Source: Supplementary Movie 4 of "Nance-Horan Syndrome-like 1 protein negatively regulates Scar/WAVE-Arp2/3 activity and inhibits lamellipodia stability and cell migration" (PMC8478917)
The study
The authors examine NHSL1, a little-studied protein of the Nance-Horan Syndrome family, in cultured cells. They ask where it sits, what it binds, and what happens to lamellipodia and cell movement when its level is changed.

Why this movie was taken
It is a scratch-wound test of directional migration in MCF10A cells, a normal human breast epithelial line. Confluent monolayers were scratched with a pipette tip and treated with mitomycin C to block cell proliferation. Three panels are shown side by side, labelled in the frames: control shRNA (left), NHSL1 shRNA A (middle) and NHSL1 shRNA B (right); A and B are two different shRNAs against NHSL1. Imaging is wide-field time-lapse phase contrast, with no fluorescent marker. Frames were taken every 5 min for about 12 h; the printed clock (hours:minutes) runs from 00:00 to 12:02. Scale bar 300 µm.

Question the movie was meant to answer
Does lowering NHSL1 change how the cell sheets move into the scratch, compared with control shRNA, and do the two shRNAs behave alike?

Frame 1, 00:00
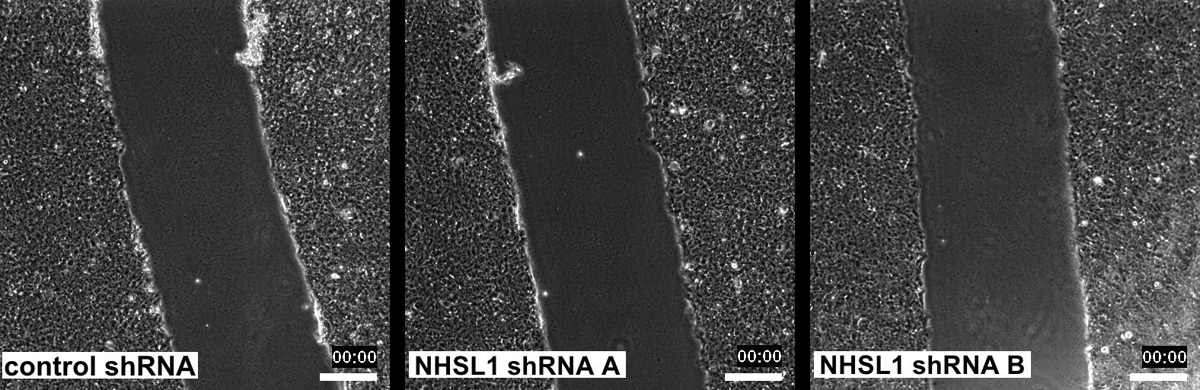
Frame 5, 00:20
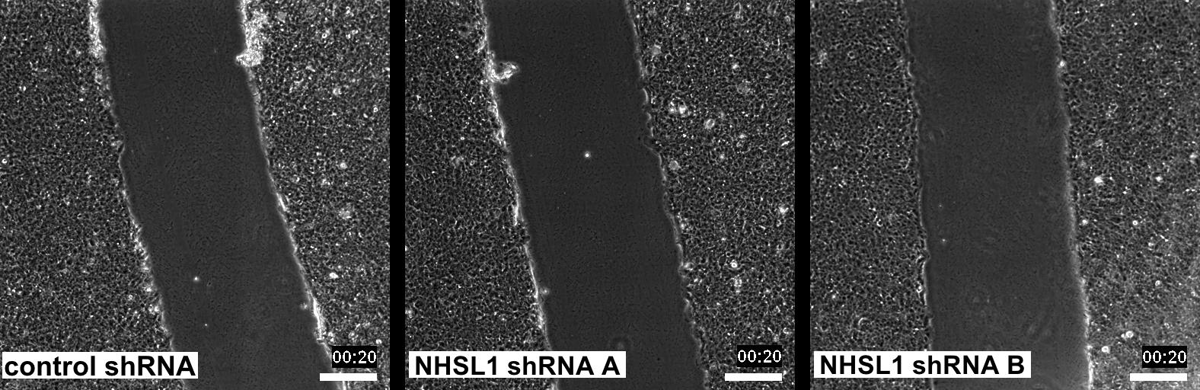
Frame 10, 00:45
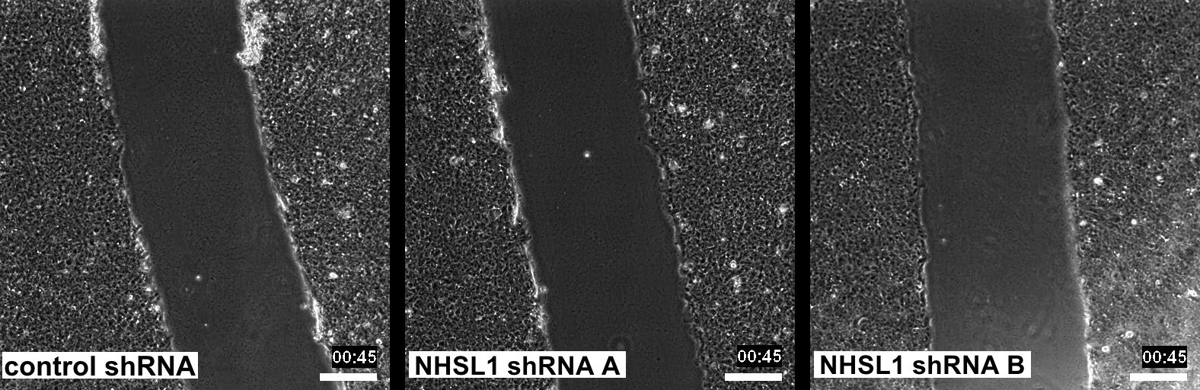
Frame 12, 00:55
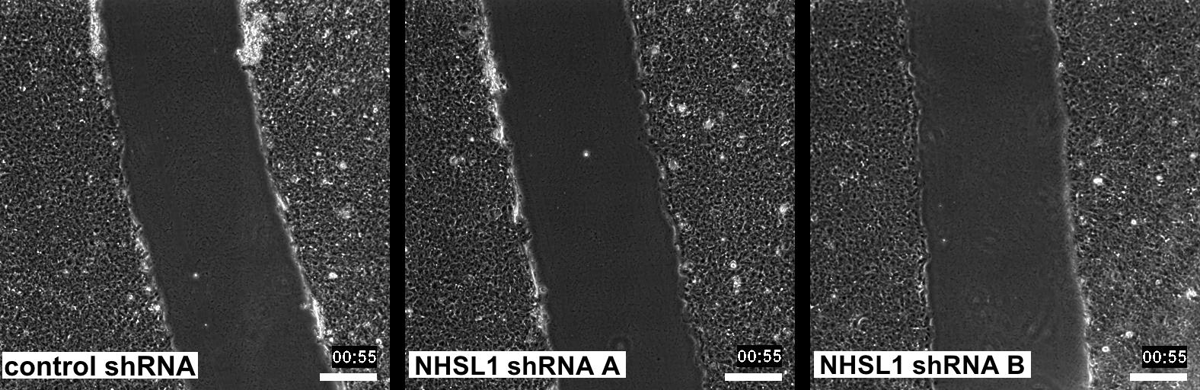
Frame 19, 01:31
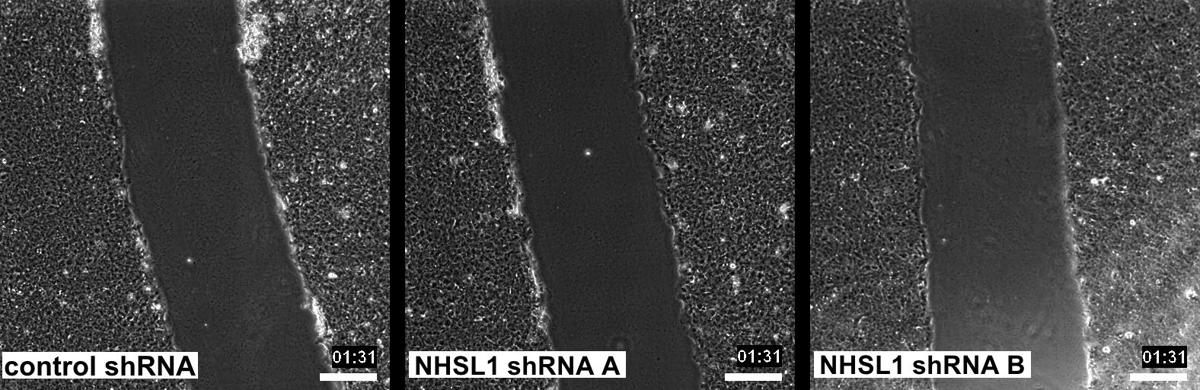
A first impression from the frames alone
The two shRNAs may close the gap by different tissue mechanics: stretch near the front in A, deep recruitment in B. Tracked positions in the notes show that rows starting 300–370 µm back advanced about 55 µm per side in shRNA B, but only about 30 µm in shRNA A and 18 µm in control. The distance between rows starting about 75 and 330 µm back grew most in shRNA A (about 45%, against 35% in B and 30% in control). The sheet whose front went furthest is therefore not the one whose rear moved most. Restrained protrusion at the edge alone does not predict this split. My inference is that junction coupling, starting density or follower crawling differs between the lines. NHSL1 dose could set the balance between stretching and whole-sheet transport, but clonal or field differences could do the same.

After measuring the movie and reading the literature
One NHSL1-knockdown sheet moves deeper behind the wound
In one filmed wound per cell line, two NHSL1-depleted sheets moved equally fast near the edge, but cells 310–370 µm behind it were carried about 56 µm in the shRNA B sheet, 32 µm in the A sheet and 19 µm in control; whether NHSL1 or wound-to-wound variation separates A from B is untested.

The film holds one wound per line, so what separates shRNA A from B cannot be tested between wounds; density, junctions and traction are also untested.

When an epithelial sheet is cut, margin cells crawl into the gap and movement fades in the rows behind. The first reader proposed that A closes the gap by stretching near the front and B by recruiting deep rows.

The measurements hold for these three wounds. Rows 310–370 µm back advanced 19 µm per side in control, 32 in A and 56 in B; stretch between 75 and 330 µm was 34, 44 and 38%. Along the wound, 5 of 5 B strips exceeded all A strips, and 5 of 5 A strips all control strips. The tracker recovered an added 36 µm movement within 2 µm, and backward tracking agreed.

The reading needs narrowing. Rows near the front moved the same in A and B (159 and 161 µm). A's profile is control's scaled up: decay length 168 against 154 µm. Its stretch needs no special mechanics. B is the outlier at 243 µm, with nearly twice A's deep movement at equal front advance. B's stretch does not differ clearly from either, and the A-B margin difference is only about 7%.

Against stronger coupling in B, velocity fluctuations lose correlation over similar distances in all sheets, and B's left side, which moves deepest, shows no lower density by a weak measure. Against dose, remaining mRNA is 42 and 35%, in pools rather than clones. More active followers in B remain possible, though its tracking is noisier.

Something may be shared by both shRNAs: 400–550 µm back, cells wandered more in 20 of 20 knockdown strips than in all 10 control strips. But this weakens with longer steps, fails for A at 100–370 µm, and A's rows beyond 490 µm advance no further than control's. It is a lead.

The paper's single-wound values scatter widely while the A and B means agree. The most likely account is faster migration after knockdown, as reported, plus wound or line variation in B.

The paper measured area at 0 and 12 h and shows no depth analysis. The nearest paper opened shows depth-resolved recruitment in MCF10A wounds and its change after MOB4 or PKN2 loss. What is left as new is an unreplicated depth profile for NHSL1 knockdown. The deciding test is depth profiles from the existing replicate movies, with nuclear density measured.

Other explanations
1. Follower cells crawl more in B than in A (about 20%). For: scatter around the mean flow is larger in B at 100–220 µm (along-wound, 320 min: B 8.4/8.9, A 5.4/6.0, control 5.7/4.9 µm). Against: at 250–370 µm B-left (5.0) is close to A (4.2/4.5); at 400–550 µm A (4.8/5.1) and B (5.3/5.3) are nearly alike; and B's tracker noise is about twice that of the others (2.0 vs 1.0 µm), so some of its excess is noise.

2. Stronger mechanical coupling in B (about 7%). For: longer decay length. Against: correlation of velocity fluctuations along the wound falls alike in all sheets (0.43–0.55 at 63 µm, 0.05–0.21 at 126 µm). The roughly 110 µm tracking window limits this test.

3. Lower starting density in B (about 5%). For: blob counts 200–480 µm back are somewhat lower on B's right side. Against: B's left side, which moves deepest, has counts like A and control. Cells are barely resolved, so the test is weak.

4. NHSL1 dose (about 2%). Against: remaining mRNA overlaps. Single-clone effects are disfavoured because the lines are puromycin-selected pools.

5. Tracking, drift, zoom or focus artefact (about 1%). Against: injection and backward tracking; side averaging; a zoom change would grow outward rather than decay with depth.

6. Rolled-up margins in control and A holding followers back. Not excluded and counted within wound variation. Against: A's right side has less debris, yet its drift-corrected ratio (0.19) is no higher than A's left (0.26).

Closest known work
Nearest opened: PMC12884785. MCF10A wound healing with PIV heat maps; in parental cells, followers are recruited up to about 500 µm deep over time; MOB4 knockout removes the speed gradient and extends the moving territory, with erratic direction; PKN2 knockout lowers coordination through weakened junctions. Same: cell line, readout, and that losing one gene changes movement depth. Differs: insert wounds, replicated knockout clones, and no NHSL1 passage returned by my search for that name. Left as new: depth-resolved numbers for NHSL1 knockdown, from one wound per line.

PMC5990758 (opened): MDCK sheets with mitomycin C; mean velocity depends on local density whatever the distance from the front and is very sensitive to lamellipodia inhibition. Makes density a serious rival.

PMC4109844 (abstract only): waves of coordination spreading back from the wound. PMC11871229 (abstract only): nhsl1b in zebrafish mesodermal cells, not an epithelial sheet. PMC13578402 (abstract only): paralogue NHS knockout in MCF10A lowers persistence.

No paper found in 8 searches reports depth-resolved sheet movement after NHSL1 loss.

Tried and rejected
My own first claim that deep cells in both knockdowns advance further and wander more at depth in general was narrowed: for A it fails for advance beyond about 490 µm and for wandering at 100–370 µm.

Frame-to-frame phase correlation gives the same order, but motion is near its 0.05 px step. Gradient optical flow underestimated movement. A library optical-flow run returned nothing and a first tracking run stopped after control. The first edge segmentation set the margin too far into the gap and was replaced. Power-spectrum cell size and blob counts do not properly test density. Bootstraps cover variation along one wound only. Other movies were not opened because all are described as single-cell or subcellular.

